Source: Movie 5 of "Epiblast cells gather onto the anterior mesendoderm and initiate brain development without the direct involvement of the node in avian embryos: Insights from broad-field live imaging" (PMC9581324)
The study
The authors film early chicken embryos cultured outside the egg on a filter paper support, tracking epiblast cells (the upper cell layer) during early brain and head development, with or without tissue grafted from other embryos.

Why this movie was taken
It is the example of a node graft in the anterior half of a host. The node is the thickened tissue at the front end of the primitive streak. A stage 4 node from a transgenic Japanese quail was placed lateral to the host's own node. Green: EGFP in sparsely labelled host epiblast cells (electroporated Supernova vectors). Magenta: mCherry in the quail graft and cells derived from it; the large magenta block in the first frame is the graft. Smaller magenta spots are not explained. Single merged view, stage 4 to stage 9, one frame every 25 min, with a printed clock running to about 23 h 45 min. No scale bar; the embryo's orientation in the frames is not stated.

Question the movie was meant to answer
What becomes of the grafted node over time, and how, if at all, do the surrounding host epiblast cells behave in relation to it?

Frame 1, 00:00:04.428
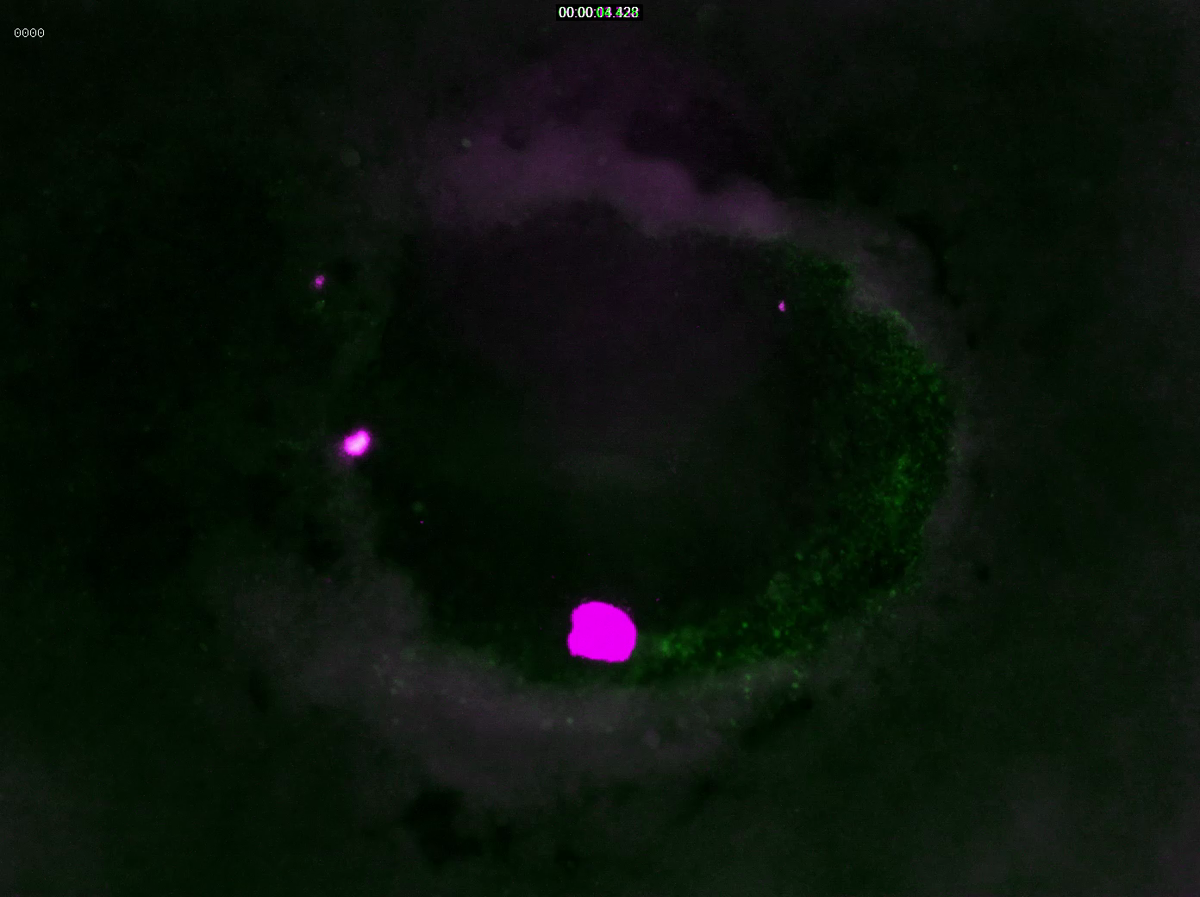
The embryo is a stage 4 chick gastrula, a flat disc whose upper layer, the epiblast, supplies ectoderm, including future brain and head skin, and feeds cells through the primitive streak to form mesoderm and endoderm. The node at the streak's front end acts as organizer: in other work its cells leave to build the prechordal plate and notochord [PMC13192143], and it secretes BMP antagonists such as Chordin that favour neural fate. A second node, from quail, now tests whether host epiblast merely changes fate where it lies or also moves in relation to the new organizer. Sparse EGFP lets the host cells' movements be followed, while mCherry marks graft descendants.

At the start the graft is still one compact, sharp-edged mCherry mass, with no visible stream of cells leaving it. It lies near the edge of the darker central disc, probably the area pellucida, with paler, probably yolkier area opaca around it. EGFP-positive epiblast cells form a dim, speckled crescent along one margin, reaching almost to the graft, with few elsewhere; this probably reflects where electroporation worked, not cells already gathering. The host node and streak are unlabelled, but a faint pale bar in the disc, directly across from the graft, is probably the thick front part of the streak. The host axis therefore probably runs along that bar, with the graft to one side; which end is the head is still uncertain.

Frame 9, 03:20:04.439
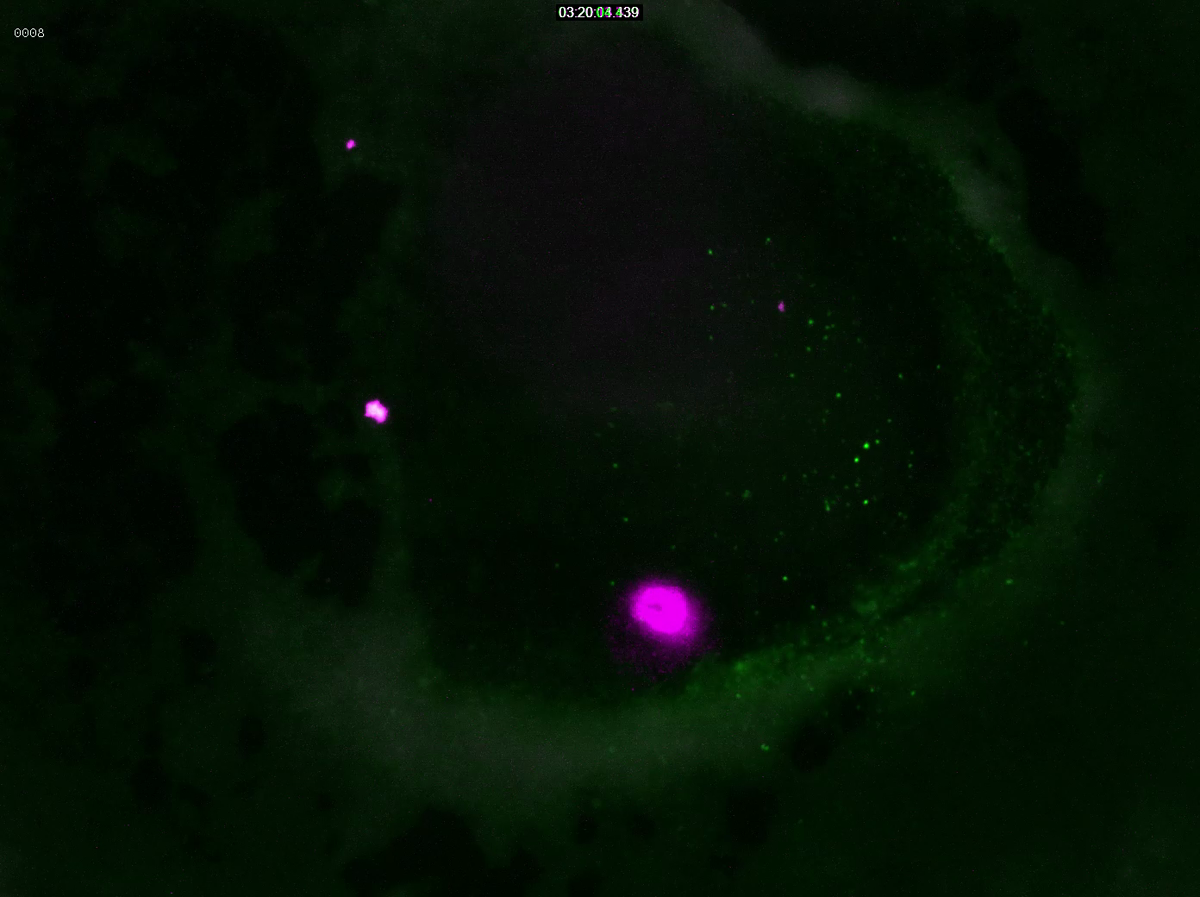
The grafted quail node is healing in and has probably begun to shed cells. Its cut corners rounded within 25 min, as cohesive tissue does. By about 1 h 15 min a dim mCherry fringe surrounds it, and by 3 h it is grainy and skewed toward the nearby area opaca border. These are probably mesendoderm cells spreading beneath the epiblast, as node cells do in other work, though blur from thick, bright tissue may contribute. Most graft cells remain in a compact core, now with a small darker slit.

Meanwhile, the host's area pellucida widens, carrying the faint crescent outward with its margin. From about 1 h 40 min, discrete EGFP-positive cells light up one after another inside it, too scattered and sudden for an inward stream; Supernova EGFP is probably accumulating in place. These cells, rather than the crescent I took as the labelled zone, are the better epiblast reporters. They show no clear convergence on the graft yet.

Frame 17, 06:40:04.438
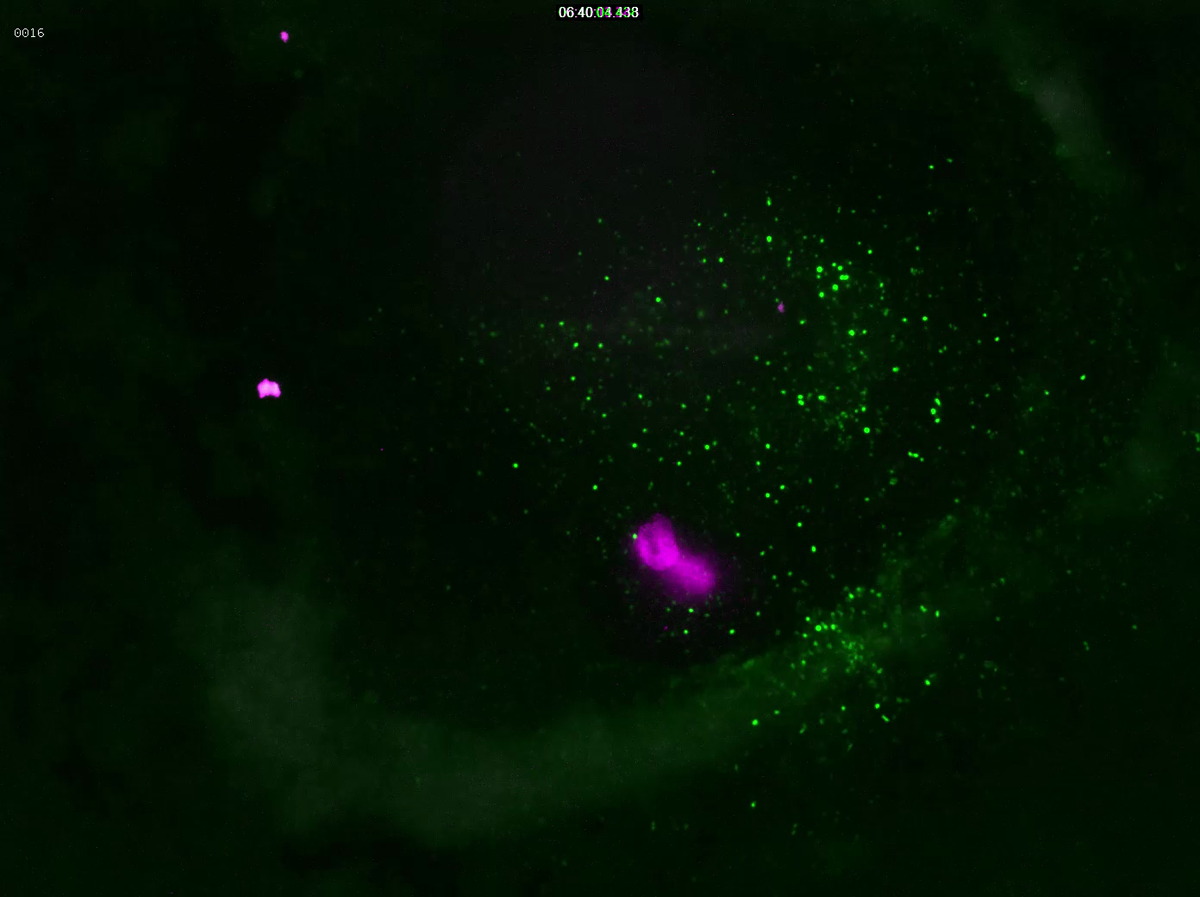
The grafted node is changing from a compact plug into an elongated axial structure. From about 4 h 35 min, the mCherry mass narrows and lengthens, and by 6 h 15 min it has two lobes: one with a dark slit, perhaps a pit or lumen, and a dimmer extension toward the area opaca border. This is probably convergent extension, as in node-derived notochord elsewhere, though tissue fates cannot be read here. A sparse mCherry haze persists between graft and border, supporting a few dispersed graft cells.

The graft also shifts inward, away from the border. EGFP-positive cells just beyond its inner end shift similarly, and one stays beside the graft, so the epiblast and graft are probably moving together as a sheet while the area pellucida expands. The few cells I can follow on the host-axis side do not close in and end slightly farther away. Beyond the outer end the gap to the EGFP cells narrows by roughly a fifth of the graft's original width, which the graft's own lengthening may explain. Many more EGFP cells appear, including between graft and border, mostly through rising reporter expression, so greater density is not yet evidence of recruitment.

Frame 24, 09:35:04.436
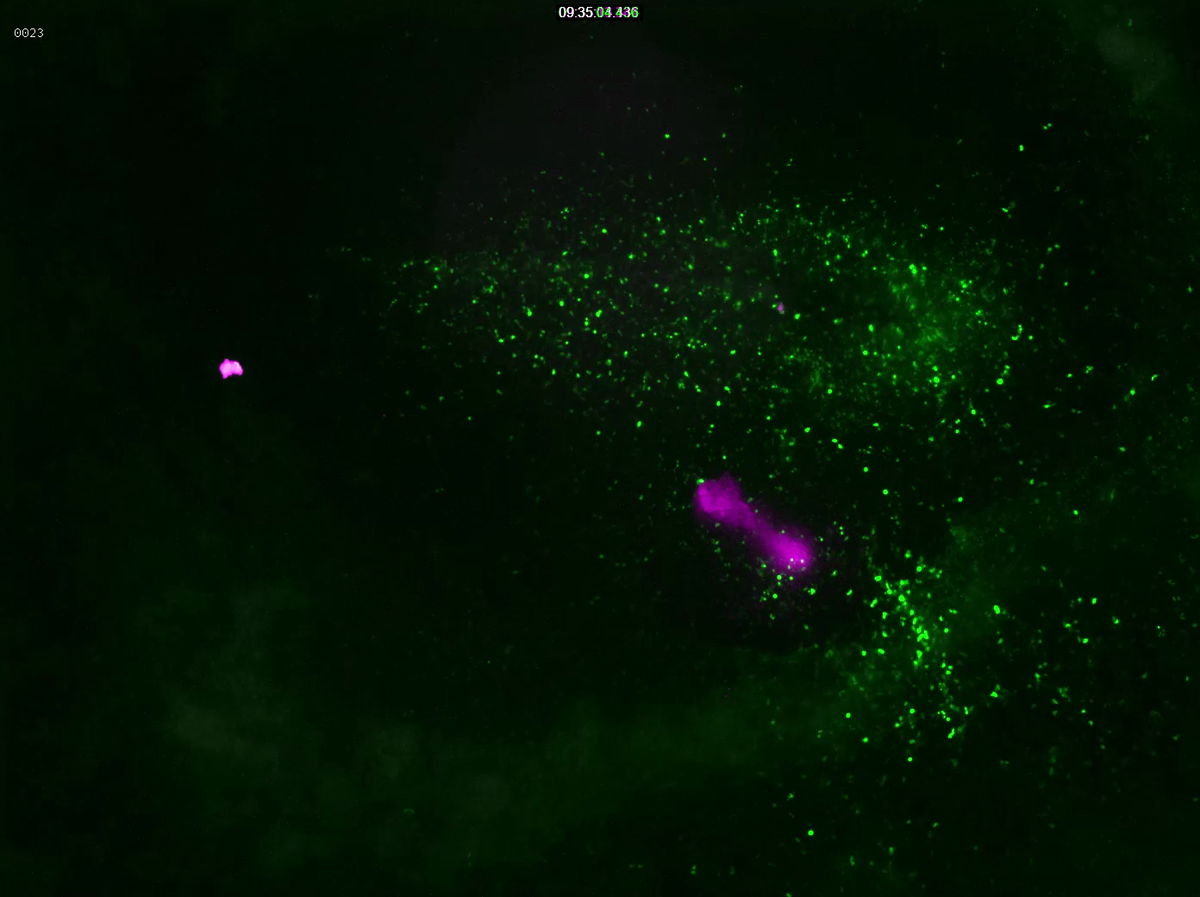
The graft's core is extending into a rod while the host sheet stretches around it. Its mCherry mass lengthens by about 40% and thins to a narrow bridge between two lobes; the slit closes and the outer lobe brightens. This supports convergent extension, probably into axial mesendoderm, though a lumen is now less likely.

Host epiblast now behaves differently on either side. An EGFP cell at the graft's inner tip travels with it throughout, so tissue and graft still move together. Beyond that end, EGFP cells draw away into a lengthening band, denser at the end toward which the graft drifts; this is probably the host's own embryonic axis elongating, with head direction unproven. At the outer end, EGFP cells come to lie against or over the lobe, and the border cluster tightens into a stripe, its gap to the graft shrinking by about a third. The lobe's own advance explains part of that. It does not explain why nearly all EGFP cells on the graft's border-facing flank also edge toward its long side, while those on the axis-facing flank drift slightly away. This sideways approach is the first sign of local gathering.

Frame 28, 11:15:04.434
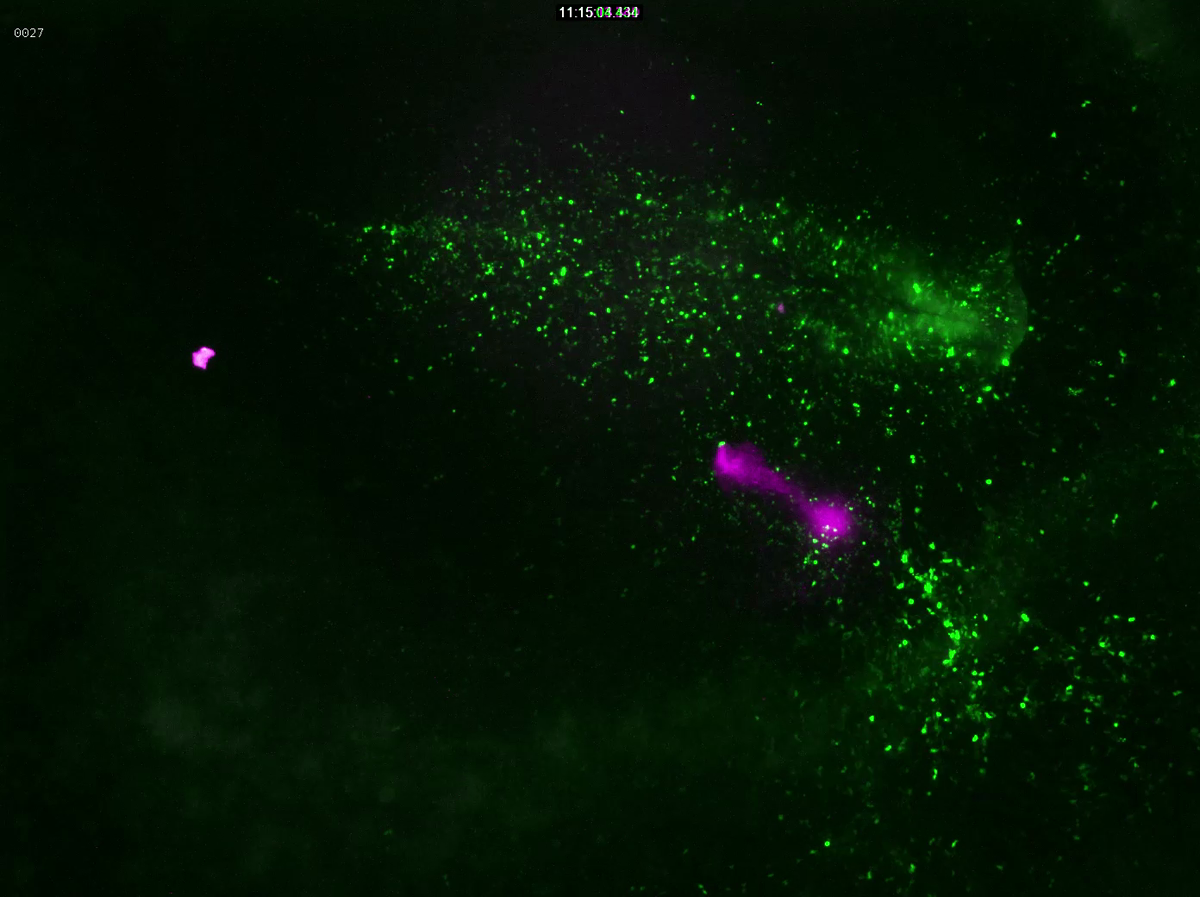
The host's own brain-forming epiblast is now folding. At the dense end of its axis, a curved front edge appears by about 10 h 25 min, probably the head fold, and a dark midline furrow, probably the neural groove, is clear by 10 h 50 min. This settles the direction I left open: the dense end is the head, and the graft lies lateral to the axis. The brighter EGFP there probably combines cells converging on the midline with thickened, folded tissue, while the opposite end keeps extending tailward.

The quail graft lengthens more slowly, its bridge thinning as the outer lobe moves headward faster than the inner one. EGFP cells at the inner tip and on the outer lobe keep their places, but the epiblast is now converging on the graft's long axis. Nearly every EGFP cell I can follow on the border-facing flank comes closer, moving toward the host axis faster than the graft does, while cells on the axis-facing flank roughly hold their distance instead of streaming away to the host midline. Cells across the graft therefore close on each other, which they do not do in the epiblast between graft and host, so the graft probably acts as a second convergence line. The border stripe also shifts headward and its gap barely changes, so the gathering is short-range. No fold or groove is visible at the graft.

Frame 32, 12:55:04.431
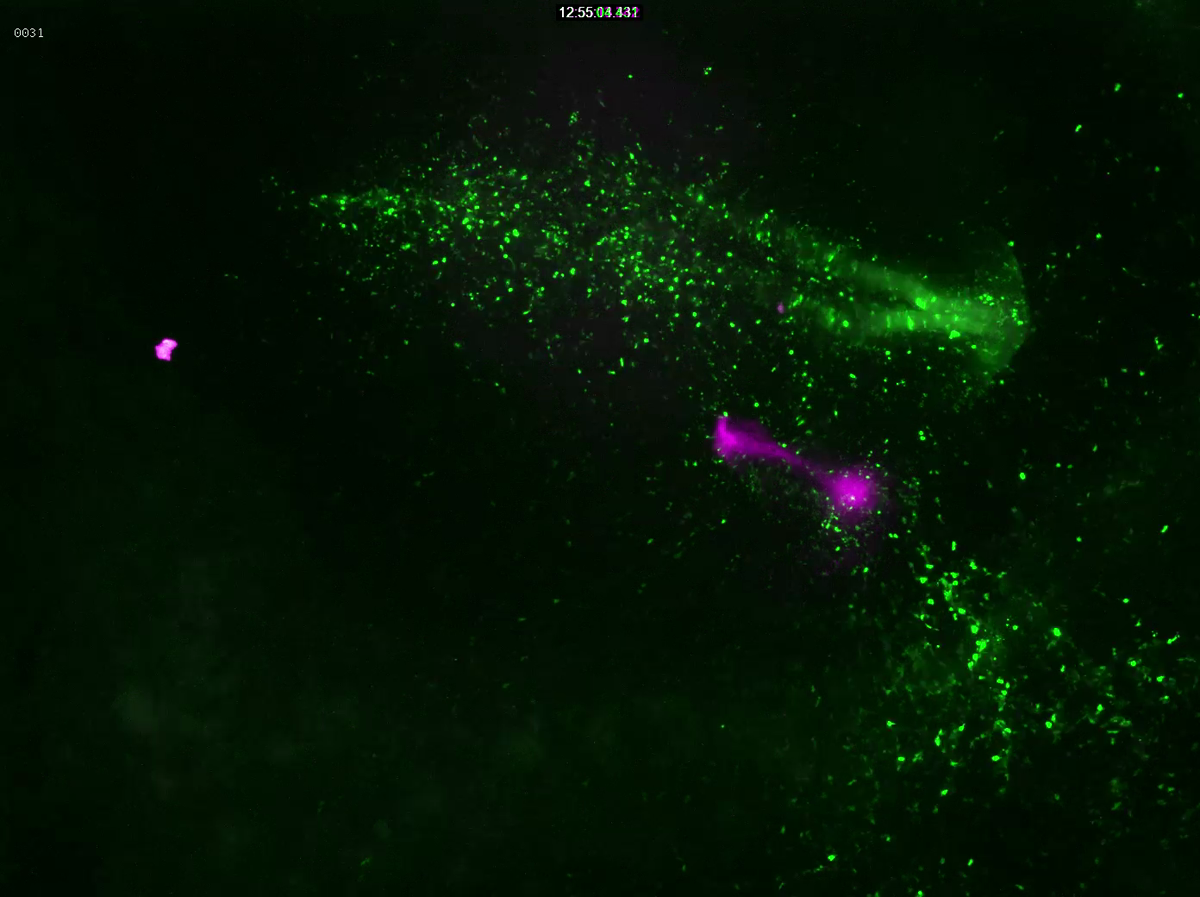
The host's brain plate is now rising into paired neural folds. The diffuse EGFP at its head end resolves into two dense bands flanking a dark midline groove, diverging tailward and meeting just behind the head-fold edge. Thickening and folding probably stack labelled cells in the bands, while medial convergence may narrow the plate; this view cannot show whether the folds have fused. The front edge barely advances while the tail end keeps extending.

The quail graft lengthens by roughly a tenth, its bridge thins further, and it swings more parallel to the host axis while drifting toward it. This probably combines its own extension with traction from the converging host sheet. Host epiblast gathers on the graft fastest now: EGFP cells on its two flanks close on each other by about a tenth or more of the graft's original width each hour, mostly through the border-facing sheet advancing as a body. Fine EGFP-positive cells accumulate along that flank as it does. The border stripe, however, loosens and falls behind the outer lobe, so this gathering does not reach it. The graft still has no visible neural fold of its own.

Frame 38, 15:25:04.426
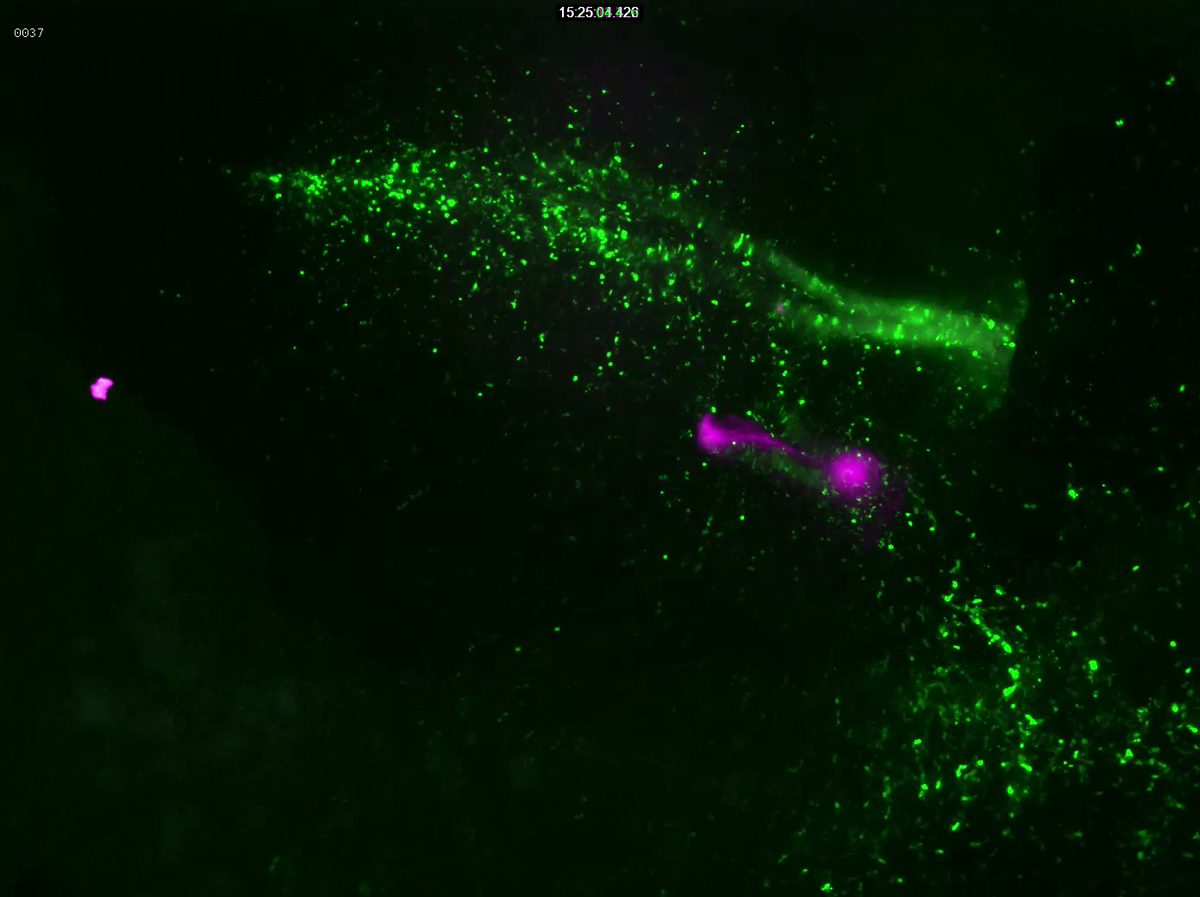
The host's neural folds are drawing together into a narrower, deeper brain rudiment. Their EGFP-rich bands run almost parallel at the head, and the fork where they separate has moved tailward, consistent with the folds coming together toward the tail, though this view cannot confirm fusion. The front edge barely advances while the tail end keeps extending.

Host epiblast beside the graft may now be thickening too. A diffuse EGFP band emerges along the graft's border-facing flank, clear by about 14 h, with a fainter one on the axis-facing flank. Because they resemble the host's folds at an earlier stage, these are probably the start of a second neural plate flanking the graft, as the node's neural-promoting signals would predict; this revises my view that nothing was forming there. The epiblast on the two flanks is still closing on the graft, so local gathering probably helps build these bands; whether the cells have also become neural cannot be read without a marker.

The graft lengthens slightly, its bridge thins, and its outer lobe swings toward the host axis. The border stripe falls further behind, so the gathering is short-range.

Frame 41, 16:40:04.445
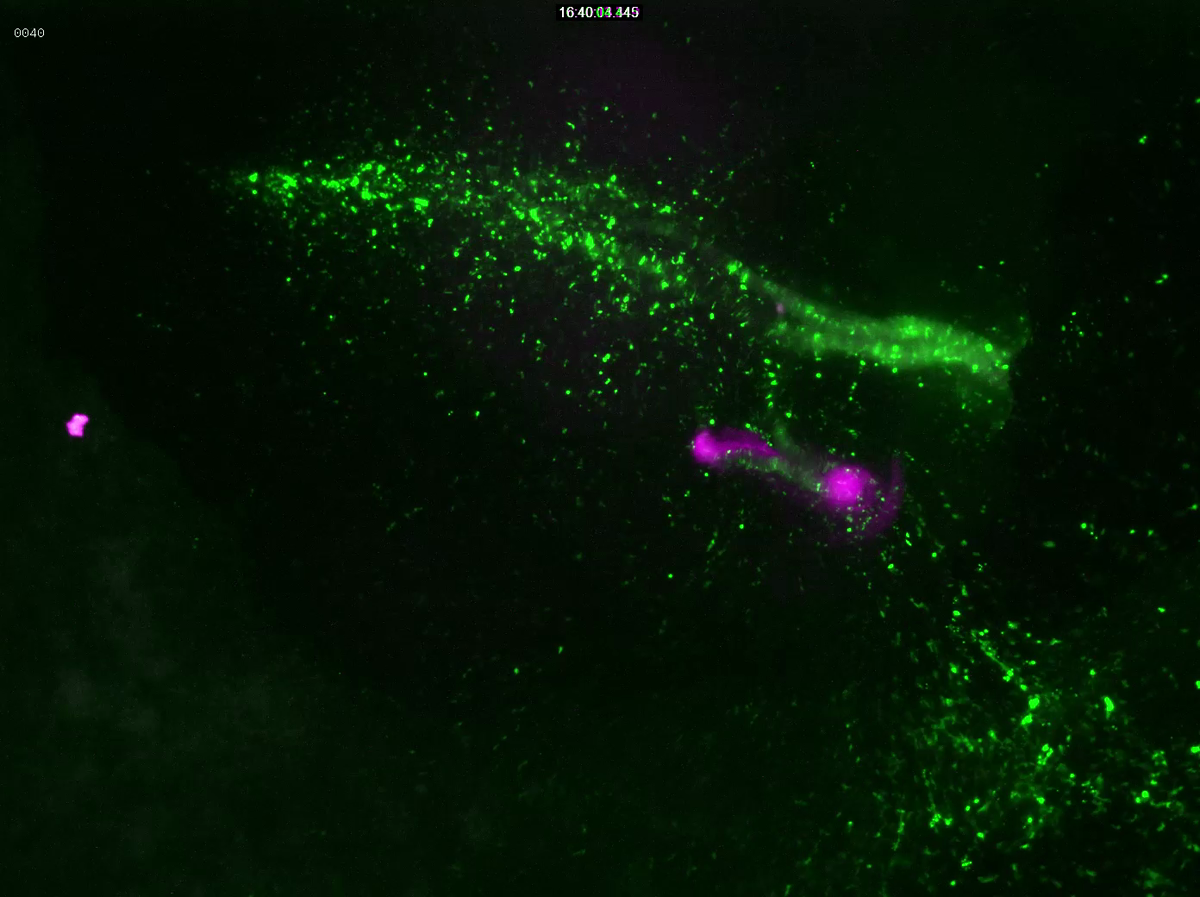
Host epiblast around the graft is now folding into what is probably a second brain rudiment. The two diffuse EGFP bands that flanked the mCherry bridge draw together over about 75 min into one band along it, next to the outer lobe, and still fork toward the inner lobe. This repeats the host's own sequence, in which folds meet near the head and diverge tailward, and strengthens the case for an induced neural plate. Single EGFP cells on the border-facing flank keep advancing on the graft with the band, while axis-side cells hold their distance, so convergence and folding go on together. The host-derived EGFP suggests the graft organizes this tissue more than it builds it. The bridge fades beneath, through thinning or overlying tissue.

The graft has stopped lengthening. A mCherry arc sharpens beyond its outer lobe, perhaps graft-derived endoderm or mesoderm along a small head-fold-like edge, suggesting the outer lobe marks the head end.

The host groove closes further tailward and its brain rudiment bulges behind the tip, possibly an early vesicle. The border stripe recedes again, so gathering remains local.

